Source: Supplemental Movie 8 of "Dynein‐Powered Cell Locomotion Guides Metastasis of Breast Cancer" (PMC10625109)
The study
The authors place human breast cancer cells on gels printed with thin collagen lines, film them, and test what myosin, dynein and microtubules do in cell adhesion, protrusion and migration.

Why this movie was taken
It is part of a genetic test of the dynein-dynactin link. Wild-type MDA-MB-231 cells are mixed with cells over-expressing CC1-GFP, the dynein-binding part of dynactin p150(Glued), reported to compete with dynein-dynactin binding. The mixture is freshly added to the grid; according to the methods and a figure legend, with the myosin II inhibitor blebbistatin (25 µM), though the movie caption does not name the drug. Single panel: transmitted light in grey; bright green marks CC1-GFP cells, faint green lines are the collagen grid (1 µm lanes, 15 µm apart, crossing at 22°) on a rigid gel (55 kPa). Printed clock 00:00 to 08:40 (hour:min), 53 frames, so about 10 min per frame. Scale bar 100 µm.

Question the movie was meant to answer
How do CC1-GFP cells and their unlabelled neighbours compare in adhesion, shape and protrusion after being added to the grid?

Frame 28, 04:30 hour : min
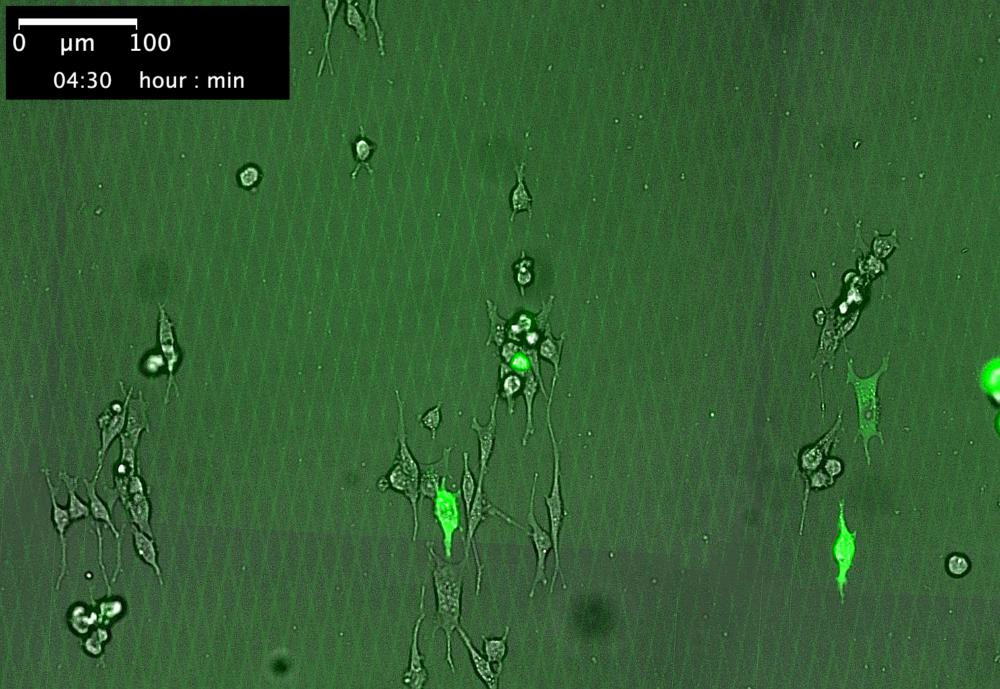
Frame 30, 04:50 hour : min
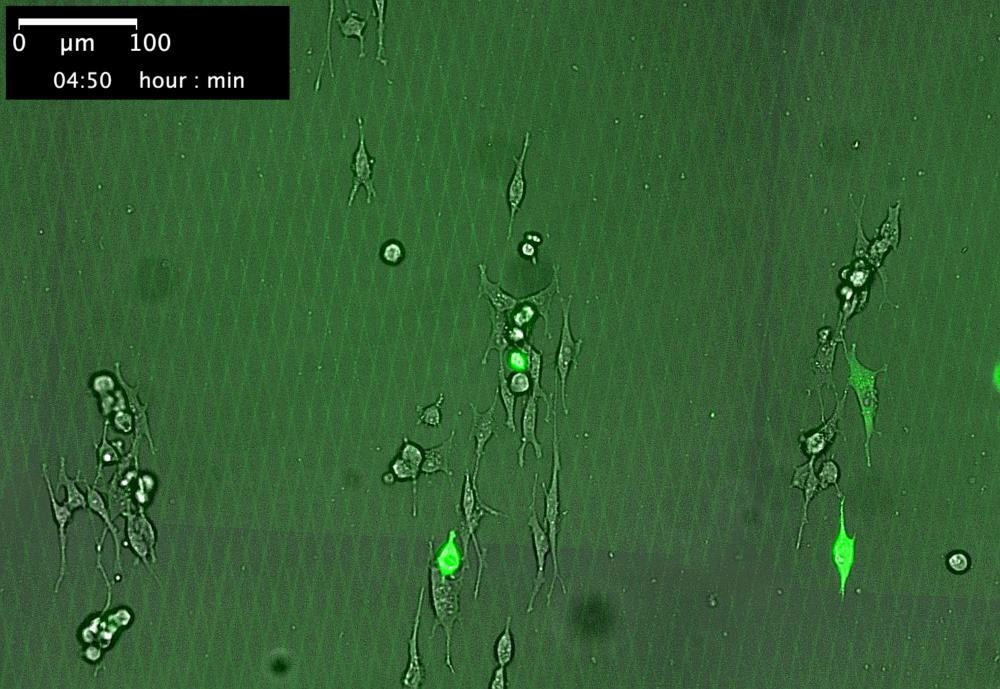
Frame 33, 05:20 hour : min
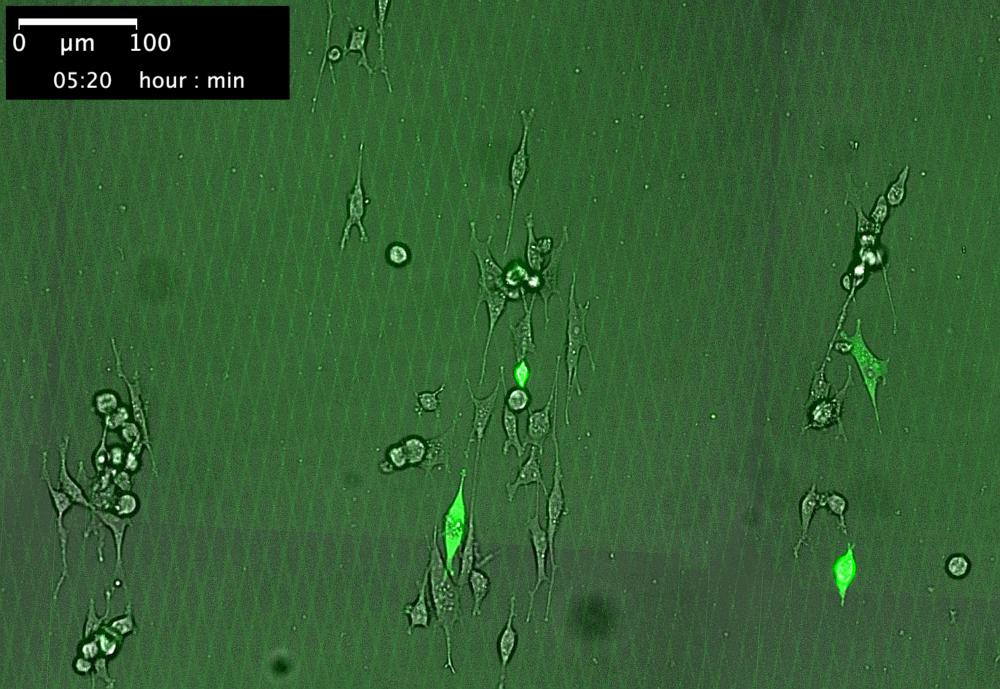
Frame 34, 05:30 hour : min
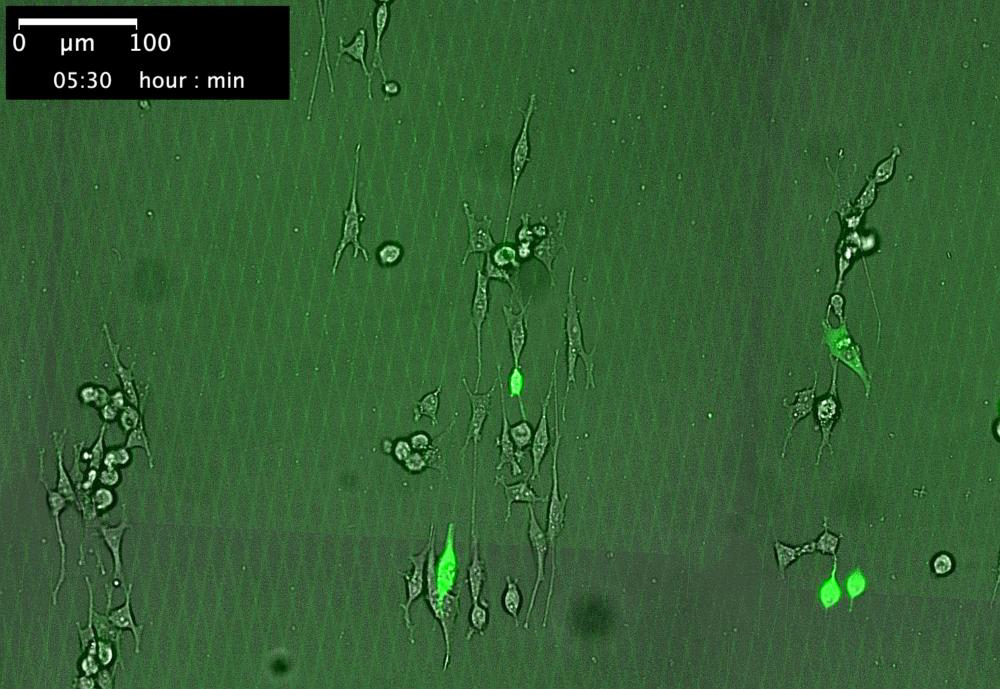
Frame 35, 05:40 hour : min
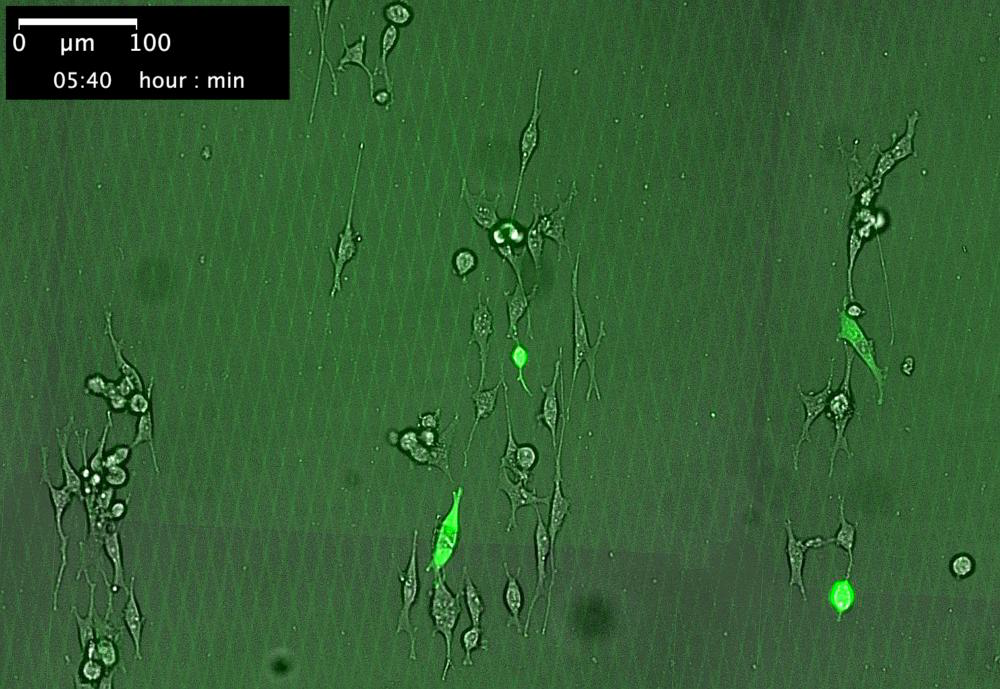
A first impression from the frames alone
A lone cell waits round for about 40 min, hops next to the chain, then spreads within about half an hour. Seen: a round cell drifts in at 04:20-04:40 and stops by 04:50. It stays at that place until 05:30. By 05:40 it is about 60 µm closer to the chain, near side processes of the central cluster. It is already less round at 05:50 and is a long spindle by 06:10. The notes report only the final fast elongation. Inference: either a thin process from the cluster caught and pulled it in, or flow moved it to a better lane. Together with the isolated cell that stays round, this suggests that spread neighbours, through contact or conditioned lanes, may license spreading. One cell cannot show this.

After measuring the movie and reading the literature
Drifting cell pauses, moves again, then spreads
One unlabelled cancer cell drifts in, rests as a ball for about 50 minutes, shifts about 64 micrometres towards a group of spread cells within one 10-minute interval and then stretches out along the collagen line; this single case fits ordinary drifting and attachment, but brief contact with a neighbour's process cannot be ruled out.

What cannot be decided comes first: with one cell and one picture every 10 min, nothing here tests whether flow moved it, whether it touched a neighbour, or whether neighbours help cells spread.

Cancer cells freshly added to a collagen grid must settle, stick and stretch out. The first reader noticed one unlabelled cell that seemed to wait, jump beside a chain of spread cells and then spread, and asked whether neighbours give permission.

The sequence is real. The cell drifts in from the upper left, stops by 04:40 and stays round within about 5 µm until 05:30. One frame later a round cell of matching size lies 61-65 µm to the right. The printed grid rules out stage movement. Length then goes 31, 48, 94, 105 µm at 10 min steps. That it is the same cell is inferred.

The hop needs no special cause. Both preceding drift steps of this cell were at least as long, about 69 and 139 µm, and one other round cell later moved about 75 µm in one frame nearby. Just before the hop the field was offset 3 px and a distant loose cell swung 11 µm, five times its usual scatter. Against this, the test cell itself did not swing, correlation between the two cells is not significant (p 0.16), and the moves share only a rightward component.

One detail favours the first reader. After registration, a neighbour's process tip in the frame before the hop lies almost exactly where the cell lands, and is gone in the next frame. No link is seen across the roughly 54 µm gap, so active pulling looks unlikely, but a drifting cell stopped by that tip, or a lane altered by it, is not excluded. The cell puts out tips while separate from neighbours in the sampled frames.

Evidence on licensing is single cells on each side. One early cell is flat at 00:40 with no attached neighbour near. One cell in Movie 7 looks round for over two hours near spread cells. One isolated cell never spreads. A second arrival on the chain is no test, because it appears to divide.

The source's Fig. S4 shows the last frame and cell dimensions, not this event. The nearest paper opened, PMC6310885, describes quick, variable spreading after attachment; PMC2363138 describes spreading within 10-30 min of arrest from flow. I favour passive drift then ordinary spreading, about 60% for a free landing. Only the licensing idea would be new, and it is untested.

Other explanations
(1) A cluster process stopped or pulled the cell. For: 1 tip at the landing point in frame 34, gone in frame 35. Against pulling: roughly 54 µm between cell edge and tip, no visible link. Not excluded. Passive drift stopped at the tip about 20%; active pulling about 5%. (2) Contact or conditioned lanes license spreading (about 20%, overlapping rival 1). For: the tip visited that spot; the only other long-dwelling isolated round cell (1 of 1; 44 detections, frames 8-53) never spread. Against necessity: 1 cell, upper left, absent from its spot at 00:30 and flat at 00:40, with no attached neighbour within roughly 250 µm by eye (segmentation of it failed; its earlier history is unknown). Against sufficiency: 1 apparently round cell in Movie 7 in sampled frames over about 2 h 40 min near spread neighbours, viability unknown. Single cells on each side do not settle it. (3) The wait was time needed to become competent to spread, wherever the cell sat: 30-40% as a contributor, not separable with one cell. (4) Two different cells, one leaving as another arrives: about 10%. (5) Mitotic rounding: unlikely; no plate or division in the test cell, unlike the second arrival, with a plate-like line in frames 42-43 and two smaller cells by frame 44. (6) Stage drift: excluded by grid registration.

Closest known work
Nearest, PMC6310885 (passages opened): attachment, time to spreading and spreading kinetics in fibroblasts and cancer cells; fast phase 5-20 min, slow phase 30-120 min, large cell-to-cell variation, Vero cells begin 7.2±3.5 min after attachment. Same: quick spreading after becoming immotile. Differs: no drift or hop, no neighbour test, uniform substrates. PMC2363138 (passages opened): colon cancer cells arrest from flow and spread in 10-30 min on laminin. Same: transport, arrest, spreading on this time scale. Differs: controlled shear, laminin, no wait then hop. PMC2711623 (passages opened): on linear gels cells keep their stiffness response unless very close or in contact; long-range neighbour effects on fibrin. Same: neighbour influence on spreading. Differs: contractile cells, final area, not onset. PMC4891134 (abstract only): detached breast tumour cells form tubulin-based microtentacles that aid re-attachment. Differs: no grid, no spreading neighbours. Left as new: only an untested idea, that a spread neighbour's process or used lane speeds the onset of spreading on line grids; no paper on that was found in checks.

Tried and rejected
Correlated rocking with the distant round cell as proof of loose tethering: r 0.54, p 0.16, n = 6, not significant. Count of isolated dwelling round cells near and far from neighbours: only 2 tracks of 3 or more frames, no statistics possible; the gap measure also picks up debris. Second arrival as contact without spreading: rejected, it appears to divide. Late lone spindle at frame 47 as lone spreading: rejected, already spread and bridged to another cell in frames 44-46. Segmentation of the early lone flat cell failed, so that evidence is visual. Registration in the left window was unstable and not used.

